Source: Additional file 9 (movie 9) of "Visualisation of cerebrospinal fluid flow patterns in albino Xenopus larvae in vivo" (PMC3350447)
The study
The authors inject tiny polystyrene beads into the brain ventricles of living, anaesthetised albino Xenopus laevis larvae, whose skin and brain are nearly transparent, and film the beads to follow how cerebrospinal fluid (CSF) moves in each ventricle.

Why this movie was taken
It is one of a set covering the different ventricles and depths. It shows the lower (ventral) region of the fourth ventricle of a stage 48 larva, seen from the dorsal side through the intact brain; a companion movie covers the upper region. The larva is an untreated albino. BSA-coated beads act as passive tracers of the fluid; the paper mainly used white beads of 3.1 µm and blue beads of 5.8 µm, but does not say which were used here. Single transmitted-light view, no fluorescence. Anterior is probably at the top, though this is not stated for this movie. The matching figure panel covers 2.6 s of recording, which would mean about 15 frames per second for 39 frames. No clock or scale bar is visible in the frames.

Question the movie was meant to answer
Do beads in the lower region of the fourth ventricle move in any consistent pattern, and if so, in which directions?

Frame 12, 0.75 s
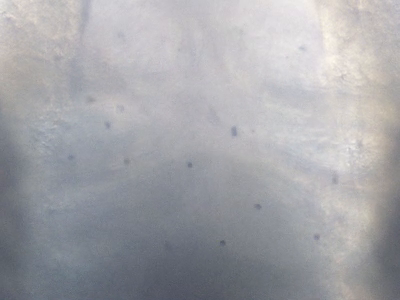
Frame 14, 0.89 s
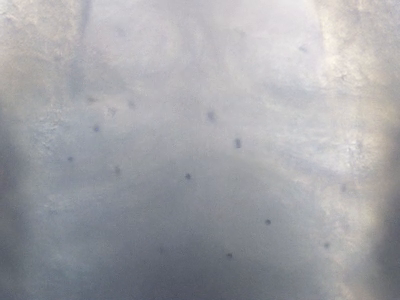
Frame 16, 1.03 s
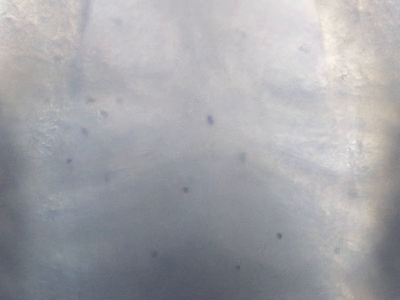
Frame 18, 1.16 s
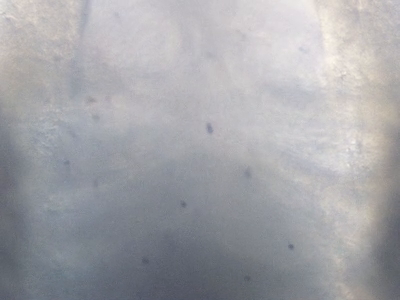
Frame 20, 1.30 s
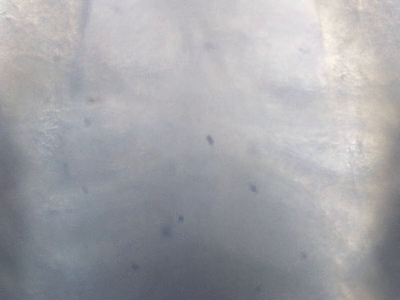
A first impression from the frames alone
A possible second, one-sided entry site where beads turn from forward to outward. Seen: beads become visible around the same off-midline patch near frames 10-11 and 18-19, and another slightly anterior near frames 22-23. The second first shifts forward, then travels outward with growing steps, then bends backward. The third follows a nearly parallel outward path. The first starts slowly and then speeds outward and back. No comparable cluster of entries is evident on the other side. The summary puts the supply near the central midline; these tracks suggest an additional posterior entry. Inference: forward-moving fluid at another depth may turn over into this plane here, making a smaller lateral roll inside the main fan. An earlier note moved from return flow to shear; repeated entry at one patch makes a local turnover worth reconsidering.

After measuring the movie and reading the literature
Forward-moving beads turn outward near the midline
In the rear hindbrain ventricle of one frog larva, at least one bead in the lower layer and one in the upper layer swim forward, slow and turn left at nearly the same place, as the known overturning circulation would allow; whether the right side does the same is not settled.

What cannot be claimed comes first. Whether the left patch is special cannot be decided here: entries in the posterior half number three left, one midline and one far right, and no second larva or depth stack exists. My own evidence for a right-hand counterpart is one hand-followed bead, which a blind linking of the same movie did not recover, and one faint track.

What is seen: three beads appear left of the midline within about 35 px, and accelerate outward from 2-4 to over 7 px/frame. One of them, the second, is well tracked before it sharpens. It moves 34 px forward in six frames with shrinking steps, 13, 9, 7, 3, 1 and 1 px, and turns left. The first has a weak forward precursor, and the third none. Random starting points rarely give such chains (0.23% of 1330), and the image does not drift.

The upper-region movie, very probably the same larva because a pigment-like spot and local texture coincide and a mirrored control fails, gives independent support. A bead in the same column slows in almost the same manner (12, 9, 6, 3, 2, 2 px), dims, and turns left; a second follows the same path and stalls. Blind counting finds nine forward tracks, of which one turns and three stall; a stricter setting finds no turn and four stalls of eight, two left and two at or just right of the midline. Shuffled frames give neither.

So forward fluid arrives beside the midline, slows and becomes outward fluid. That this involves sinking is an inference from blur and from the opposite directions at the two focus levels. The driver, whether roof cilia or wall shape, is untested. A crossing track with a different heading shows layers or moments that differ, not which.

The source paper describes the two opposed layers and plots these tracks in Figure 3j without comment on turning. Hagenlocher and colleagues already described the loop in Xenopus, with descent near the rostral end and medial beads moving sideways and up; OCT work shows overturning fields in mid-sagittal section. What remains is a small addition: in one larva, some turnover occurs farther back, beside the midline. The first reader's turnover idea is partly supported; the separate one-sided entry site is not shown. Longer recordings with focal stacks, in several larvae, would decide both.

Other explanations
1) A distinct, left-dominated local roll: about 25%. For: 3 left entries, and the only turn found by blind linking is left. Against: beads also stall at the midline or just right of it (2 of 4 stalls, x 212-215; 2 left; strict setting), hand-seeded right turn R1, and a faint right entry.
2) Defocus artefact on stationary beads: about 3%. Against: B moves 34 px with smooth slowing; no drift; precursor displacements differ between beads; upper-layer beads are sharp while moving forward.
3) Mis-linking of a faint forward bead to another outward bead: about 5% for B, about 30% for A, about 15% for L1 after f15, where it is only 3.5-7 noise units.
4) Pure shear between layers without vertical exchange: about 7%. Against: the same bead goes forward then outward (B, L1). In-plane curving within one layer would need B to stay in focus, and it does not.
5) Flow changing in time: not excluded; the crossing tracks are 12 frames apart.

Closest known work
Nearest: PMC3848805 (opened), Hagenlocher 2013, Xenopus fourth ventricle. Same: fast forward roof flow, beads propelled down and returning slowly backward along the ventral midline, medial beads moving laterally and dorsally back into the roof stream. Different: descent is placed near the rostral end. Left as new: in one larva, some beads turn over farther back, beside the midline.
PMC6470164 (opened): OCT, two opposite-turning fields in the fourth ventricle, seen in mid-sagittal section; no left-right entry map in the passages read.
PMC7731788 (opened): same five fields, fastest in the posterior fourth ventricle.
PMC3350447 (source, opened): two opposed layers; no turning tracks described.

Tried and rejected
Drift. Random-start chains as the source of forward precursors (0.23%). A constant focus shift. Left-right test (no power). Blind census of the upper movie: it confirmed one left turn and four stalls, but did not recover the right turn I had followed by hand, so the earlier "both sides" claim was withdrawn. Stage 42 movie would not decode. Five literature searches gave no report of a paramedian entry site in the fourth ventricle. A script failed on syntax.

